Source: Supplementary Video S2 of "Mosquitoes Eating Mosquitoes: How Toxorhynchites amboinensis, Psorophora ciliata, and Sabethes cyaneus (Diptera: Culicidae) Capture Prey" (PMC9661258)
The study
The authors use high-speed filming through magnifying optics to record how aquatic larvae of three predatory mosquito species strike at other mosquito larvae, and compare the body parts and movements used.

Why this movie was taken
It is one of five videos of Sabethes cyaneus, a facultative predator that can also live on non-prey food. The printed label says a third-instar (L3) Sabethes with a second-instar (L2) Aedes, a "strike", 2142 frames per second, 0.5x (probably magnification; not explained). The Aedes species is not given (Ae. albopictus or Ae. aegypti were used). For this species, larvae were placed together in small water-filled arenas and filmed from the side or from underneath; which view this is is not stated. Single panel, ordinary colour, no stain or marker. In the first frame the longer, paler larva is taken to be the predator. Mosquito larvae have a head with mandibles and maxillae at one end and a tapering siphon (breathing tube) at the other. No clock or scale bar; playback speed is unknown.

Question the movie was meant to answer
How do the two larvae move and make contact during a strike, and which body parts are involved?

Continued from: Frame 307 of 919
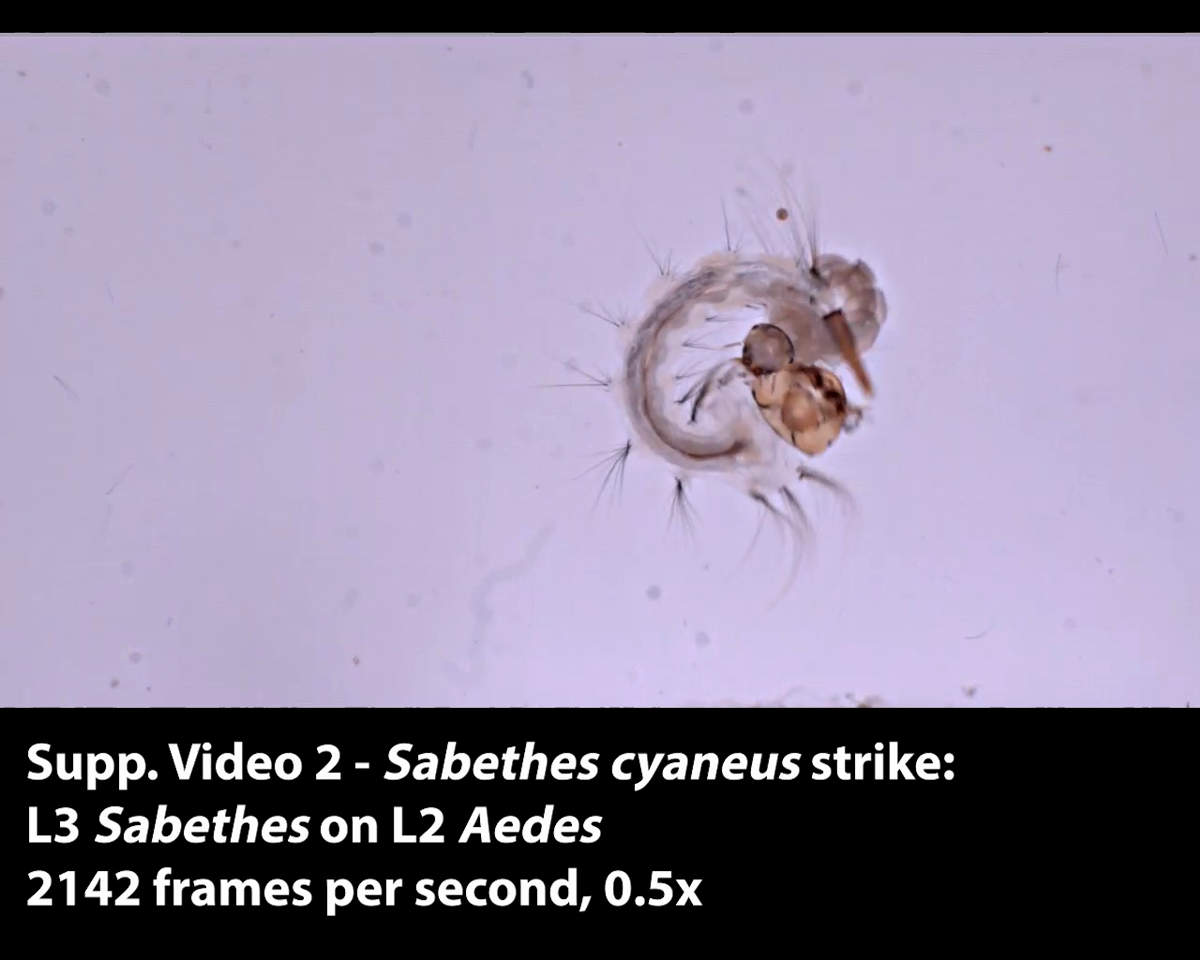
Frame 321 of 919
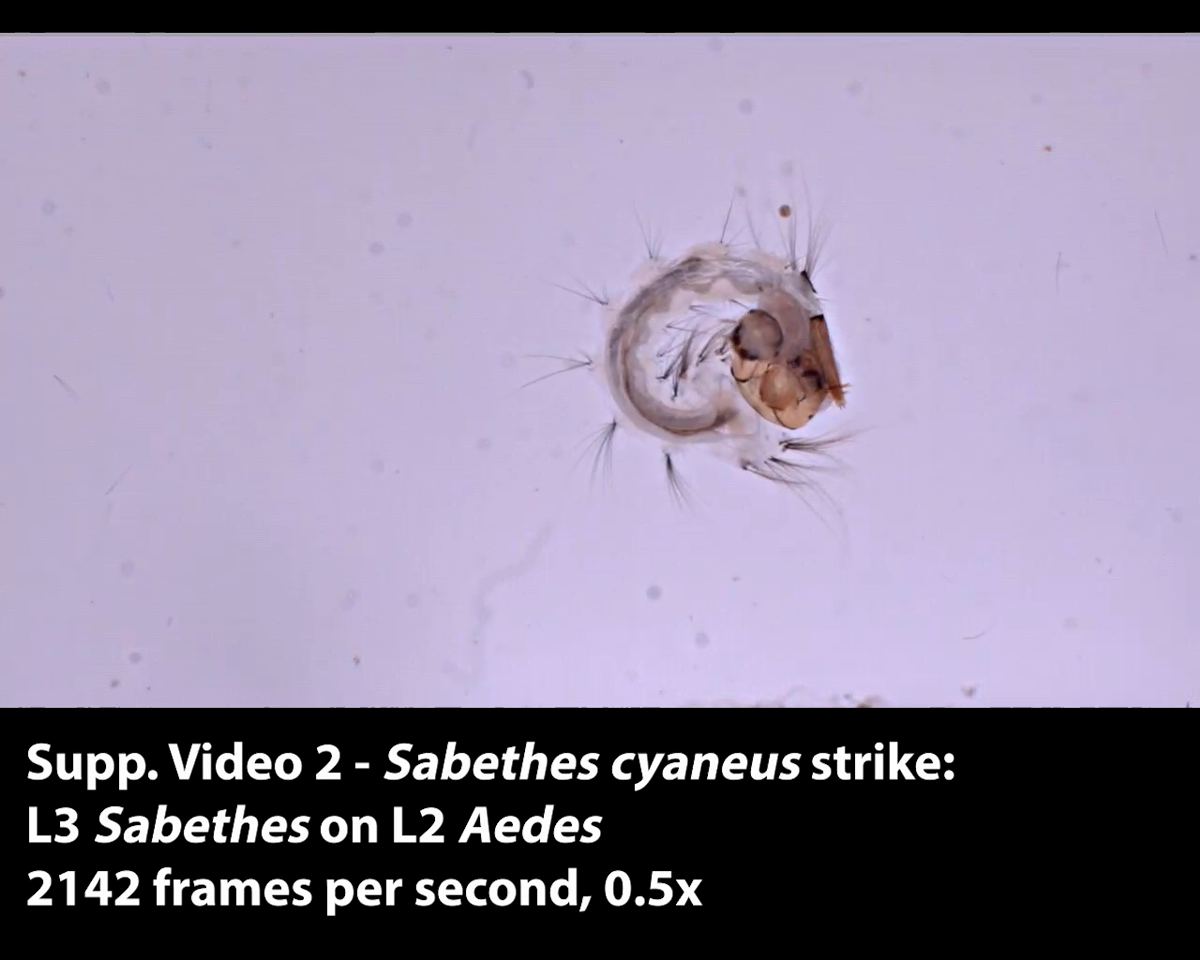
The Sabethes completes its hook into a nearly closed ring, trapping the Aedes between its head and tail in about 6.5 ms if every recorded frame is shown. Its head moves toward its tail while the siphon swings across the front of the head, until the siphon tip overlaps its own mouthparts. Most of this occurs in the first two-thirds, then the posture almost settles. The thoracic bristles, previously trailing, spread sideways, consistent with less water drag as the head slows.

The dark mouth region comes up against the prey's trunk. A tufted mouthpart process that stood out from the corner of the head disappears there within about 2 ms, leaving only a plain rod, probably the antenna, beside the siphon tip. The mouthparts may be closing on the prey at this point, but the siphon and prey overlap them, so the bite itself cannot be seen.

The Aedes' curled rear abdomen, which projected outside the siphon, passes inward behind it until nearly hidden. It travels farther than the siphon base, so the siphon does not simply cover it. The predator's last segments probably sweep it in, directly or with entrained water, though the prey could also be curling tighter. The prey's head shifts only slightly, alongside the predator's head. The tail thus seems to act as a barrier or scoop bringing prey to the mouth.

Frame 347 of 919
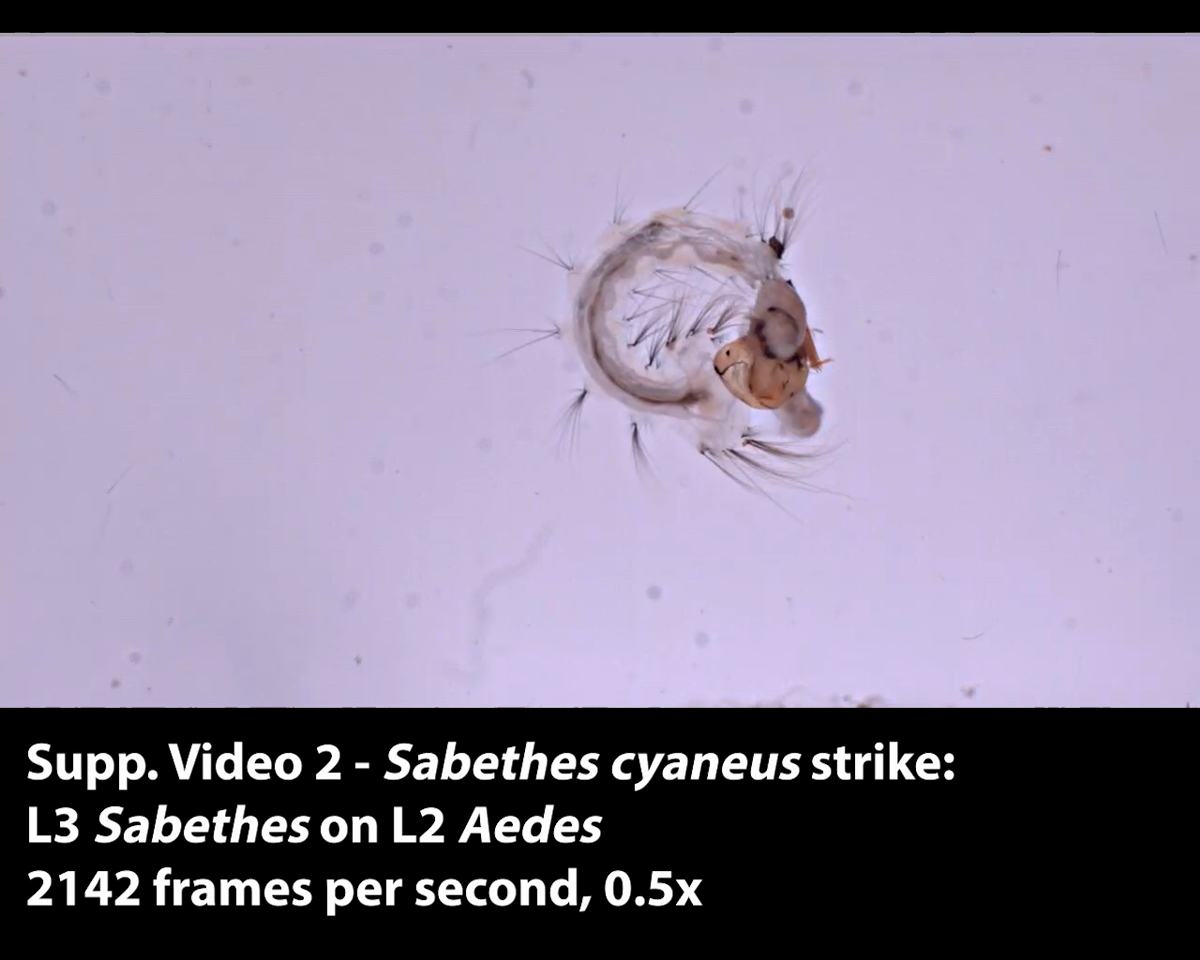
The Sabethes holds its nearly closed ring while the Aedes pushes its rear abdomen out behind the predator's head, over about 12 ms if every recorded frame is shown. The predator's head, tail and arched abdomen drift together away from the prey side with little further bending. This suggests that its inner-flank muscles still hold the curl and that the loop is coasting or recoiling in water.

A pale, rounded part of the Aedes, probably a fold of its curled abdomen, first peeps out from behind the side of the predator's head capsule and then emerges as a steadily growing bulge. The rear abdomen that had vanished behind the siphon has therefore probably slid on underneath the head. The prey's head and thorax also shift outward and come to cover much of the siphon. The curl could be squeezing a soft, slippery body outward, or the Aedes could be uncurling itself. Either way, the tail barrier has not immobilised the prey. The mouthparts now lie against or across its body, but overlap hides whether they grip it.

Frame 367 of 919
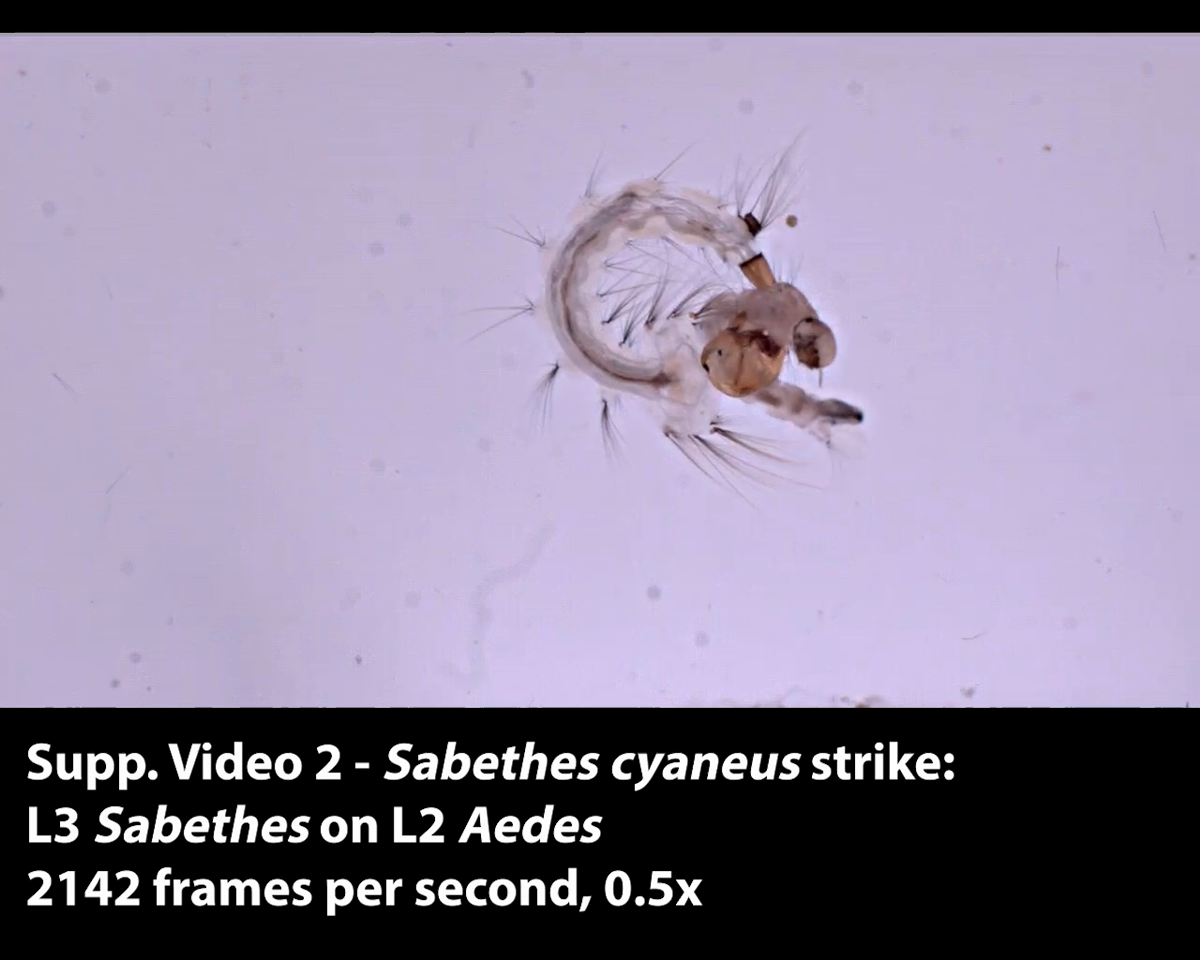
The Aedes is now uncurling within the Sabethes' ring. Over roughly 9 ms, if every recorded frame is shown, the bulge beside the predator's head unfolds into a nearly straight rear abdomen tipped by the dark siphon, mostly in the first half. This favours active extension by the prey over squeezing alone. The prey's head also swings outward.

The Sabethes stays curled as its whole loop drifts away from the prey side. More of its siphon base is exposed while the tip disappears behind the Aedes, so the prey has shifted along the siphon as well as outward.

Both ends of the prey now project, but the trunk between them, thorax and front abdomen, stays between the predator's siphon and the dark mouth region as the predator's head recoils. That continued closeness suggests that the mouthparts have caught the thorax or front abdomen, with the siphon as a backstop, but overlap hides any bite.

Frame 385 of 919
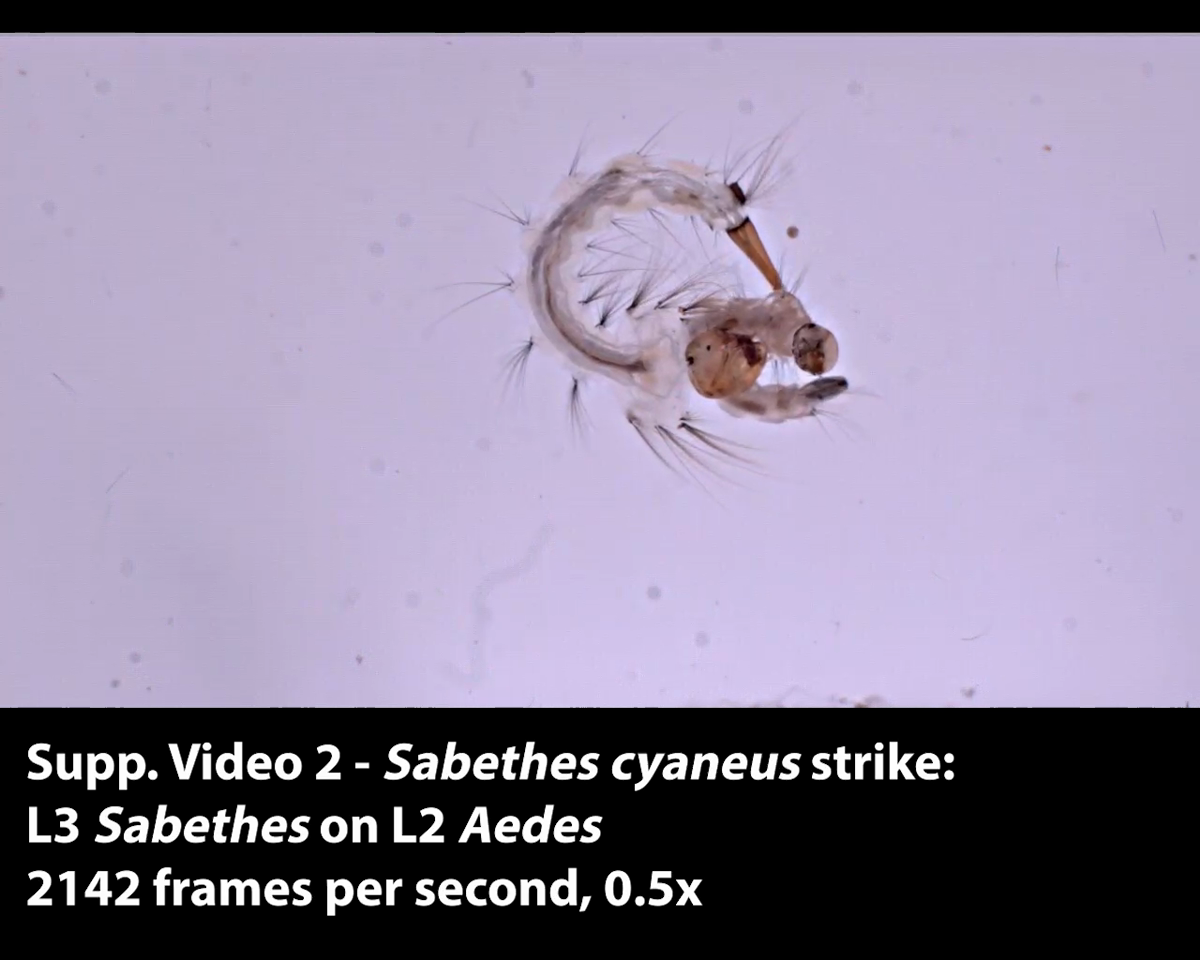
The Sabethes begins to open its ring while its head stays against the prey, so the mouthparts, rather than the tail barrier, now seem to keep the Aedes in place. Over about 8 ms, if every recorded frame is shown, the predator's tail draws steadily away from its own head and the siphon slides out from behind the prey's thorax until only its tip still overlaps or touches it. The inner-flank muscles are probably relaxing, perhaps helped by elastic recoil of the body wall.

The Aedes does not follow the siphon. Its thorax stays alongside the dark mouth region, and its inner edge shifts with the predator's retreating head, which strengthens the case for a mouthpart hold, although the bite itself remains hidden.

The prey's freed rear abdomen bends again, swinging its siphon toward its own head. This probably reflects one-sided muscle contraction in a struggling larva, although drag from the water could contribute. It has not pulled free.

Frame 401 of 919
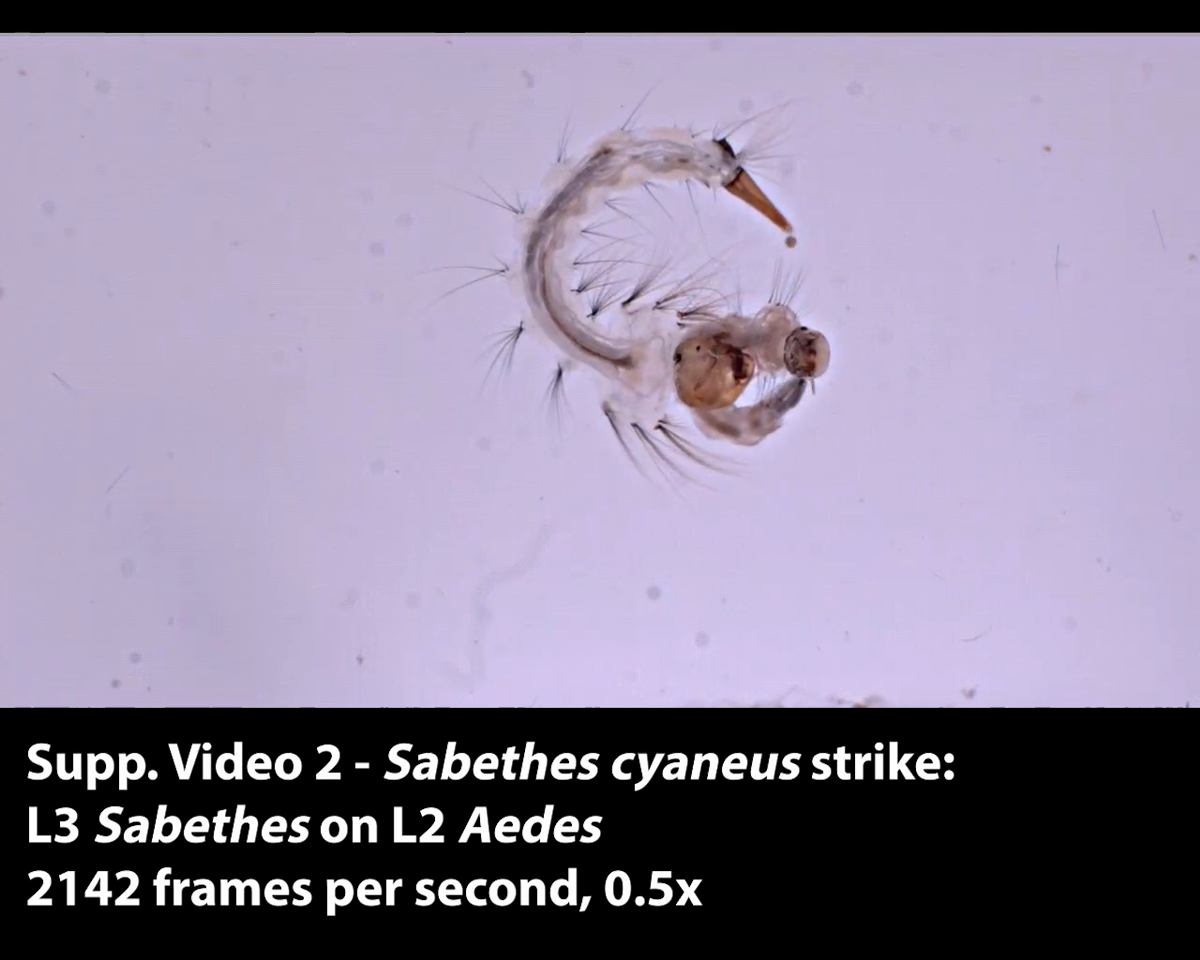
The Sabethes now appears to hold the Aedes with its head alone. As the ring opens further, its siphon loses all overlap with the prey, and a clear gap grows between the siphon tip and the prey's thorax within about 7.5 ms, if every recorded frame is shown. With the tail no longer there as a backstop, the prey's head and thorax still drift with the predator's head and keep nearly the same spacing from it. This strengthens the case for a grip by the mouthparts on the thorax or front abdomen, although entrained water could help and the bite itself is hidden.

The Aedes keeps folding its rear abdomen, bringing its siphon up to its own head until the two overlap. The bend sharpens steadily while the front end barely changes, so one-sided muscle contraction probably drives it. Its body now loops around the predator's mouth end: a wriggle that, with the front end held, has not carried it away.

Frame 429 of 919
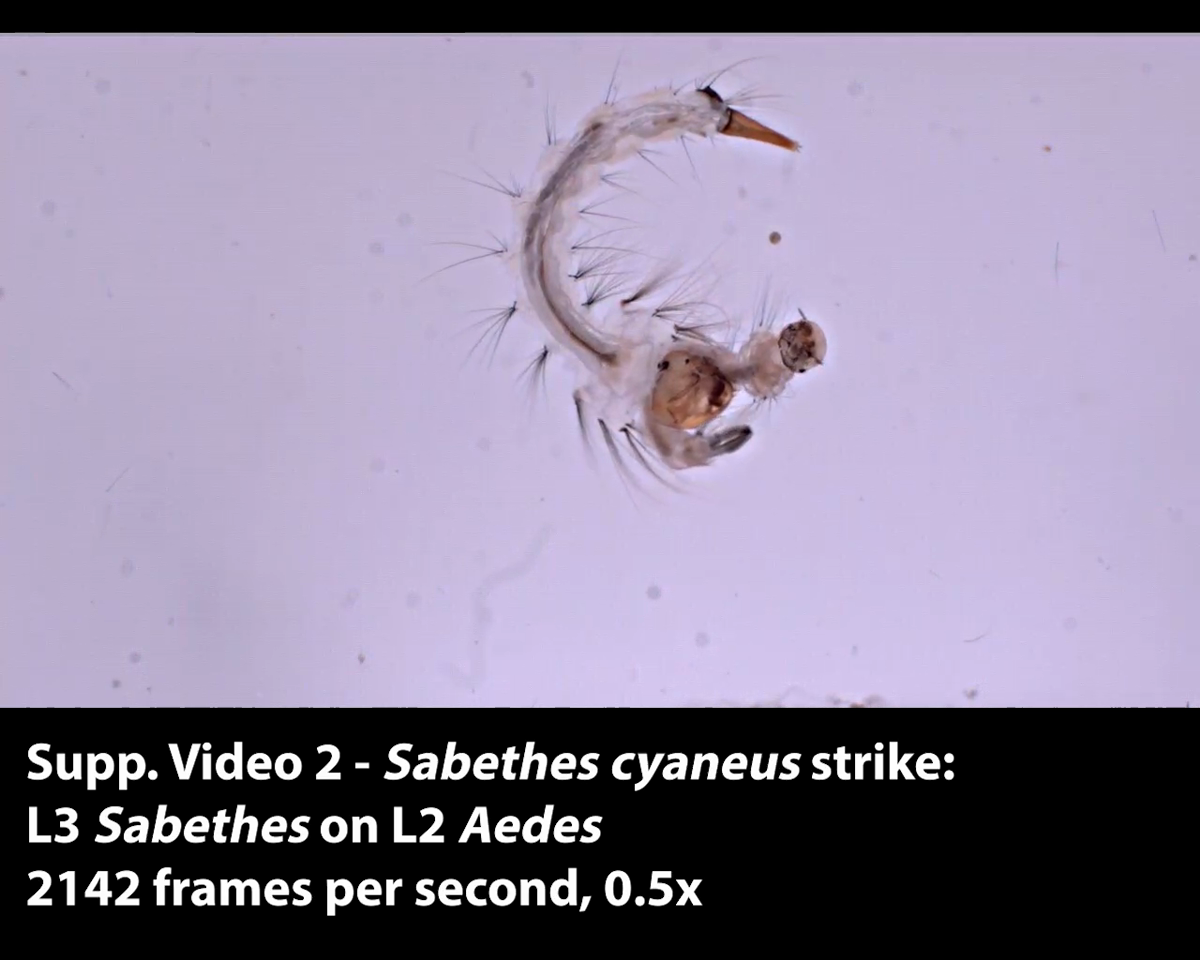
The Sabethes keeps hold of the Aedes as it uncoils, and the likely grip point is now clearer: the prey's front abdomen. Over about 13 ms, if every recorded frame is shown, the predator's siphon swings steadily away and its head draws back, as expected if the inner-flank muscles keep relaxing and the body wall recoils. The prey's head and thorax no longer keep their spacing but move farther from the predator's head, while a narrow stretch of abdomen still runs to the dark mouth region. This places the grip behind the thorax, though the bite remains hidden and the body could simply be draped around the head.

The Aedes opens its fold: its siphon parts from its own head early on, then swings back below the predator's head as the rear abdomen slips farther behind it. The prey may be reversing its flexion in a struggle, or being dragged by the retreating head; either way, it has not broken free.

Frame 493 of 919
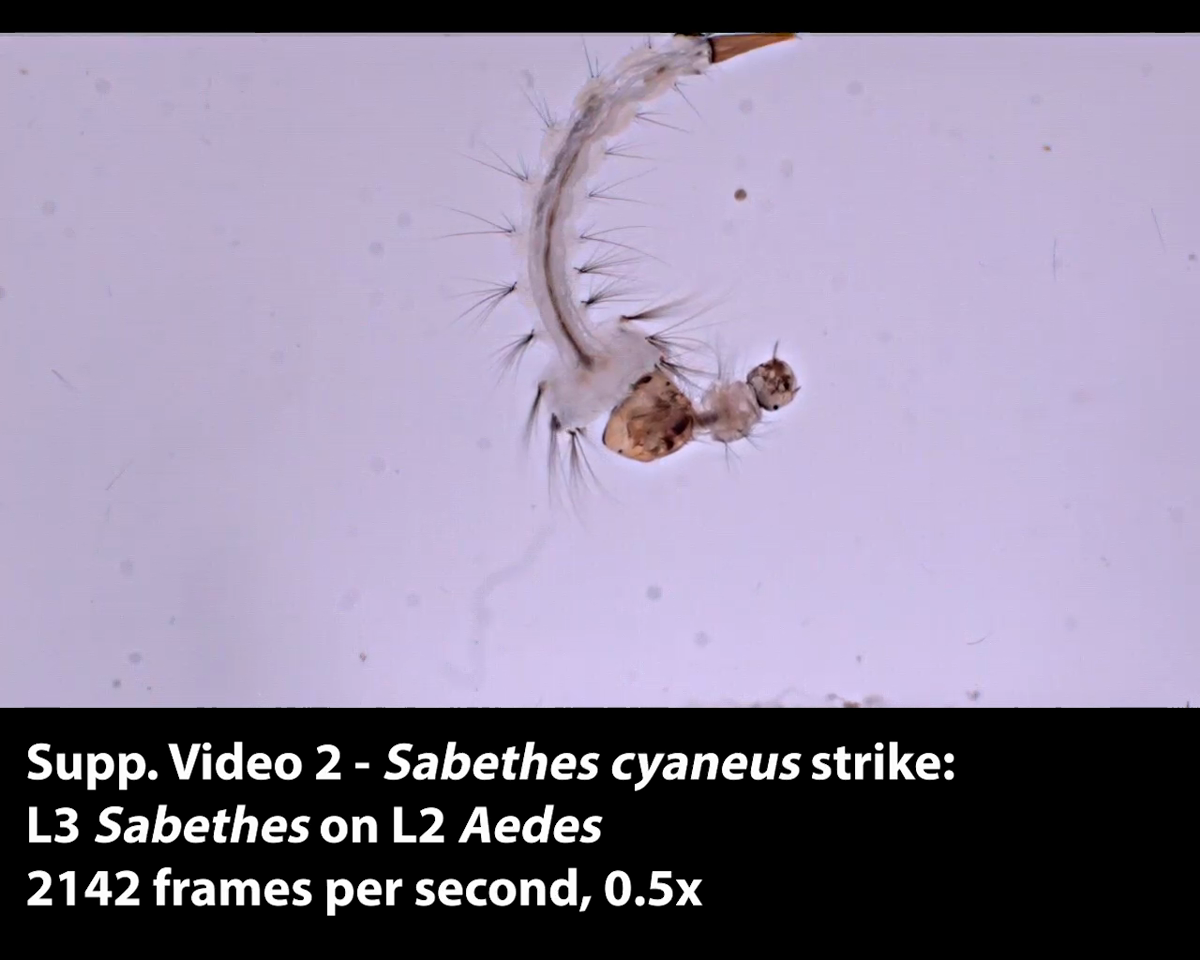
The Sabethes continues to relax out of its strike curl while its head still carries the Aedes, so the hold no longer depends on any help from the tail. Over about 30 ms, if every recorded frame is shown, its abdomen straightens and its siphon swings farther away, more slowly than in the earlier closing stroke. Its head recoils and turns, and the prey's head and thorax move with it at almost constant spacing. A speck drifting inside the open curve moves tailward instead, so water alone is less likely to be carrying the prey. The narrow front abdomen still meets the dark mouth region, probably where the mouthparts grip.

The Aedes' rear abdomen swings behind the predator's head until its siphon disappears behind the thorax and bristles. The siphon outpaces the recoiling head instead of trailing it, which favours active unbending over the dragging I suggested earlier. This probable struggle has not freed the prey; the bite itself remains hidden.

